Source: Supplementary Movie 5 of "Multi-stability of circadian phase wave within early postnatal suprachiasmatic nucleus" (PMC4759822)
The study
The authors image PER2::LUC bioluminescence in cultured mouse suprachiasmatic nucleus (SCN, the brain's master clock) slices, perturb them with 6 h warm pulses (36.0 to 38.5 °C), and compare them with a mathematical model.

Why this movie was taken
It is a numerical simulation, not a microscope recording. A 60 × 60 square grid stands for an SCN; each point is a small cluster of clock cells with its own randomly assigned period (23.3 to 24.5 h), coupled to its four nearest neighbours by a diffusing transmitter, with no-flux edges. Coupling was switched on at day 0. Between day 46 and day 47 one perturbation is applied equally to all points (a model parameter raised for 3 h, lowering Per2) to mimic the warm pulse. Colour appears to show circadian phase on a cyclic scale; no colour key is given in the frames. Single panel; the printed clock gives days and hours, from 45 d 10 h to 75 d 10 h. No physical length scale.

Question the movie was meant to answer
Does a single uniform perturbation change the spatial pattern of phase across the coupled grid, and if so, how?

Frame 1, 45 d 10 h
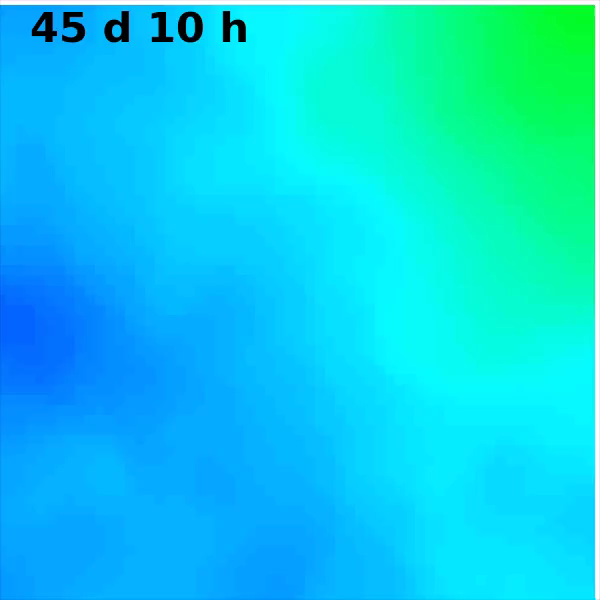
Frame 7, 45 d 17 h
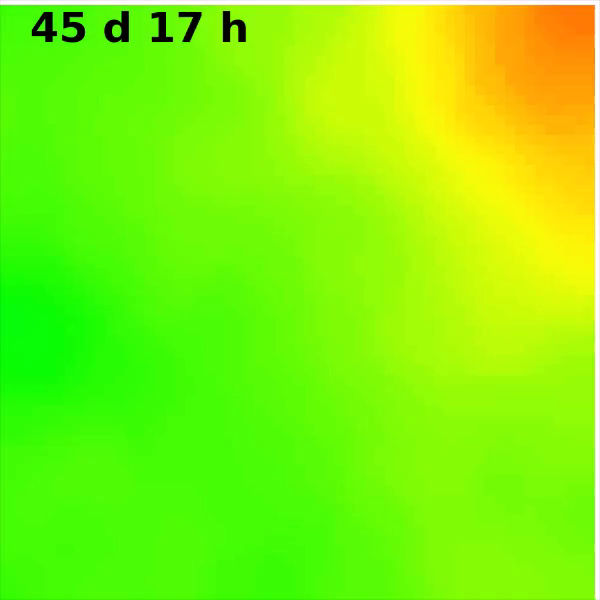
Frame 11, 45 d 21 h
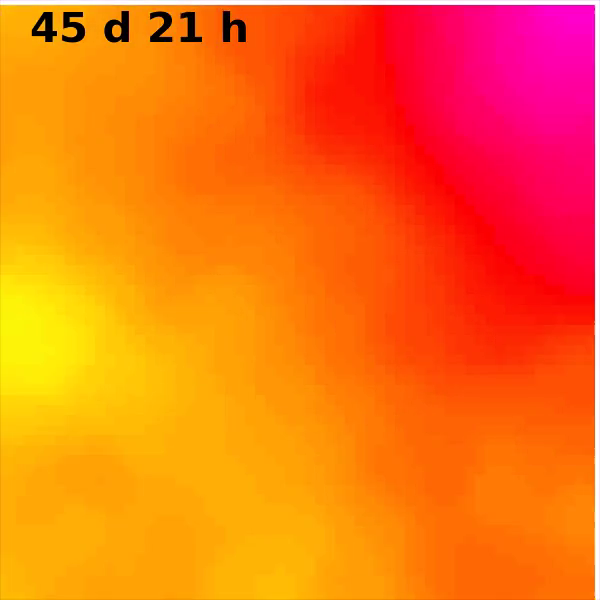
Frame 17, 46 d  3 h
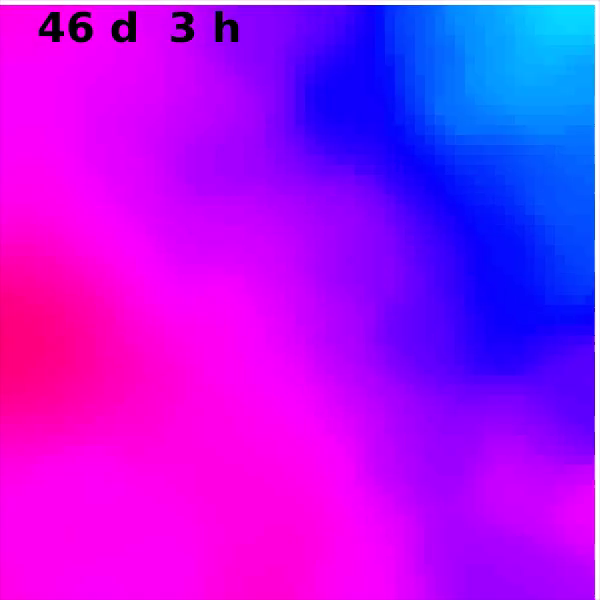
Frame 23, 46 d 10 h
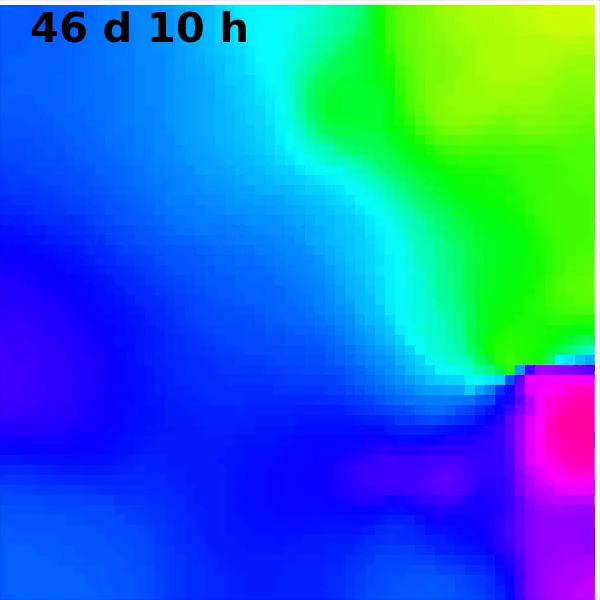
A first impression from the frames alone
Both tears formed at phase islands that already existed before the pulse. Seen: an early lobe on the corner's flank is present at 45 d 21 h and 46 d 3 h and bulges into the new front at 46 d 10 h. A few clusters at almost the same place break from their neighbours at 47 d 1 h, with a remnant at 47 d 23 h and none obvious by 48 d 21 h. The lasting pivot pair formed beside the small late island near the edge. Inference: these islands probably mark chance groups of unusually fast or slow clusters, which lie where the phase gradient steepens most. The pre-pulse phase map might then predict where a uniform push will tear the network.

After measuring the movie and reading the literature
In a re-run model, tears follow weak rhythm
In a simulated brain clock only one of two places disturbed by a uniform pulse was already a visible early patch, and my approximate re-run of the published equations suggests that tears start where the rhythm is weak, often over fast cells, rather than where the phase map is steepest.

What cannot be tested comes first: the authors' assigned periods and amplitudes are not published, and the movie shows phase only. The cause of its two disturbances is therefore inferred from a re-run.

The first reader said both tears formed at phase islands present before the pulse. This holds for 1 of 2. The flank patch leads its surroundings by about 0.3 h before the pulse and later forms a small bubble, though it winds only briefly at 47 d 23 h. The edge island was seen at 46 d 3 h, after the pulse began at 46 d 1 h; before, there is only a 0.1-0.3 h dip 5-7 cells away. One pivot lasts, not a pair. Neither site is at the steepest gradient. Colours also change rate before the pulse, so only frames 1-7 are a safe baseline.

Fast cells are plausible. Curvature of the phase map is partly a fixed fingerprint (r=0.61 between pre-pulse and day-94 waves; null maximum 0.23). The flank ranks at the top in both, but 67th-84th in Movie 4; the edge is 99th-100th in Movies 4 and 6 but 78th before the pulse.

I re-ran the printed equations with rescaled time, because printed speeds give 81 h cycles, and coupling that matches Movie 4's defect counts. Of 288 pulses, 74 tore the lattice, at 121 sites: fast (percentile 0.84, but 0.68 at equal phase), with average gradient (0.54). Setting periods to the mean at pulse onset left 72 events in place. A further test separated phase from amplitude over 192 pulses in 12 draws: true state 74 events; amplitude equalised 0; phase smoothed with amplitude kept 37; another draw's amplitude 52, at moved sites; rebuilt control 70. So amplitude is needed in this model, and fast cells matter largely through it.

Against this: phase smoothing halves events, so phase islands contribute; amplitude percentile is 0.23 at equal phase, not 0.04; 76 of 121 sites lie near walls covering 41% of the area; and the re-run loses coherence by day 46, unlike the movie.

The paper marks both bubbles in Fig. 5e and credits intrinsic inhomogeneity, without saying which kind. Weak oscillators resetting strongly is established theory. A limited search found no map of tear sites on amplitude. This is a modest refinement, in a model only.

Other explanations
1. Visible phase islands alone (first reader). For: flank site; smoothing phase halves events and shifts sites. Against: no island at the edge site (1 of 2); phase kept with equal amplitude gives 0 of 192; another draw's amplitude moves the sites. As sole cause about 10%; as a contributor likely.
2. Steepest gradient. Against: 35th and 67th percentile in the movie, 0.54 in re-runs. About 3%.
3. Phase alone, near the unstable point of the response curve. For: needed, and the paper timed the pulse so. Against: points of equal pre-pulse lead shifted by about -2 h or -5 to -10 h by location; 0 of 192 with equal amplitude. Necessary, not sufficient.
4. Wall effect. For: the edge bubble is on the wall; 76 of 121 re-run sites lie within 6 cells of it, against 41% of area; smoothed speed also varies more near walls. Against: 45 interior sites show the same speed bias (0.85; 0.67 at equal phase). Contributes; for the edge bubble alone it may be a main cause, about 20%.
5. Display artefact. May distort frames 9-23 and the blocky flank bubble at frames 35-39; does not explain the lasting pivot or the flank lead in frames 1-7.

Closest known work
Nearest opened: PMC4759822 (source): same two bubbles and same general cause (intrinsic inhomogeneity plus unstable phase). What is left as new is only which inhomogeneity: local amplitude, tested in a re-run. 
PMC9203024 (same group, passages opened): a global perturbation makes singularities in model SCN networks, used for counts and decay; the passages read do not relate birth sites to period or amplitude. 
PMC5770461 (abstract opening only): weak-amplitude Clock-delta19 SCN with large resetting; same principle, whole tissue, not birth sites. 
PMC4740389 (abstract opening only): frequency noise in a gut pacemaker lattice, phase only. 
Weak oscillators reset more strongly: established theory (general knowledge).

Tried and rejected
Single-cell pulse response, too weak (about 1.2 h) to tear; coupling lowers amplitude. 
Coupling scaled by 2 or 3.36: too few early defects against Movie 4. 
High-pass phase maps as a fingerprint: weak, contaminated by fronts and old bubbles. Pinwheel-state Laplacian maps: dominated by the front and near-zero or negative against day 94. 
Steepest gradient: rejected. 
'Setting periods to the mean at the pulse removes the tear': rejected, it recurs in place. 
First amplitude test used amplitude at one moment, which mixes in phase; replaced by cycle-mean amplitude.

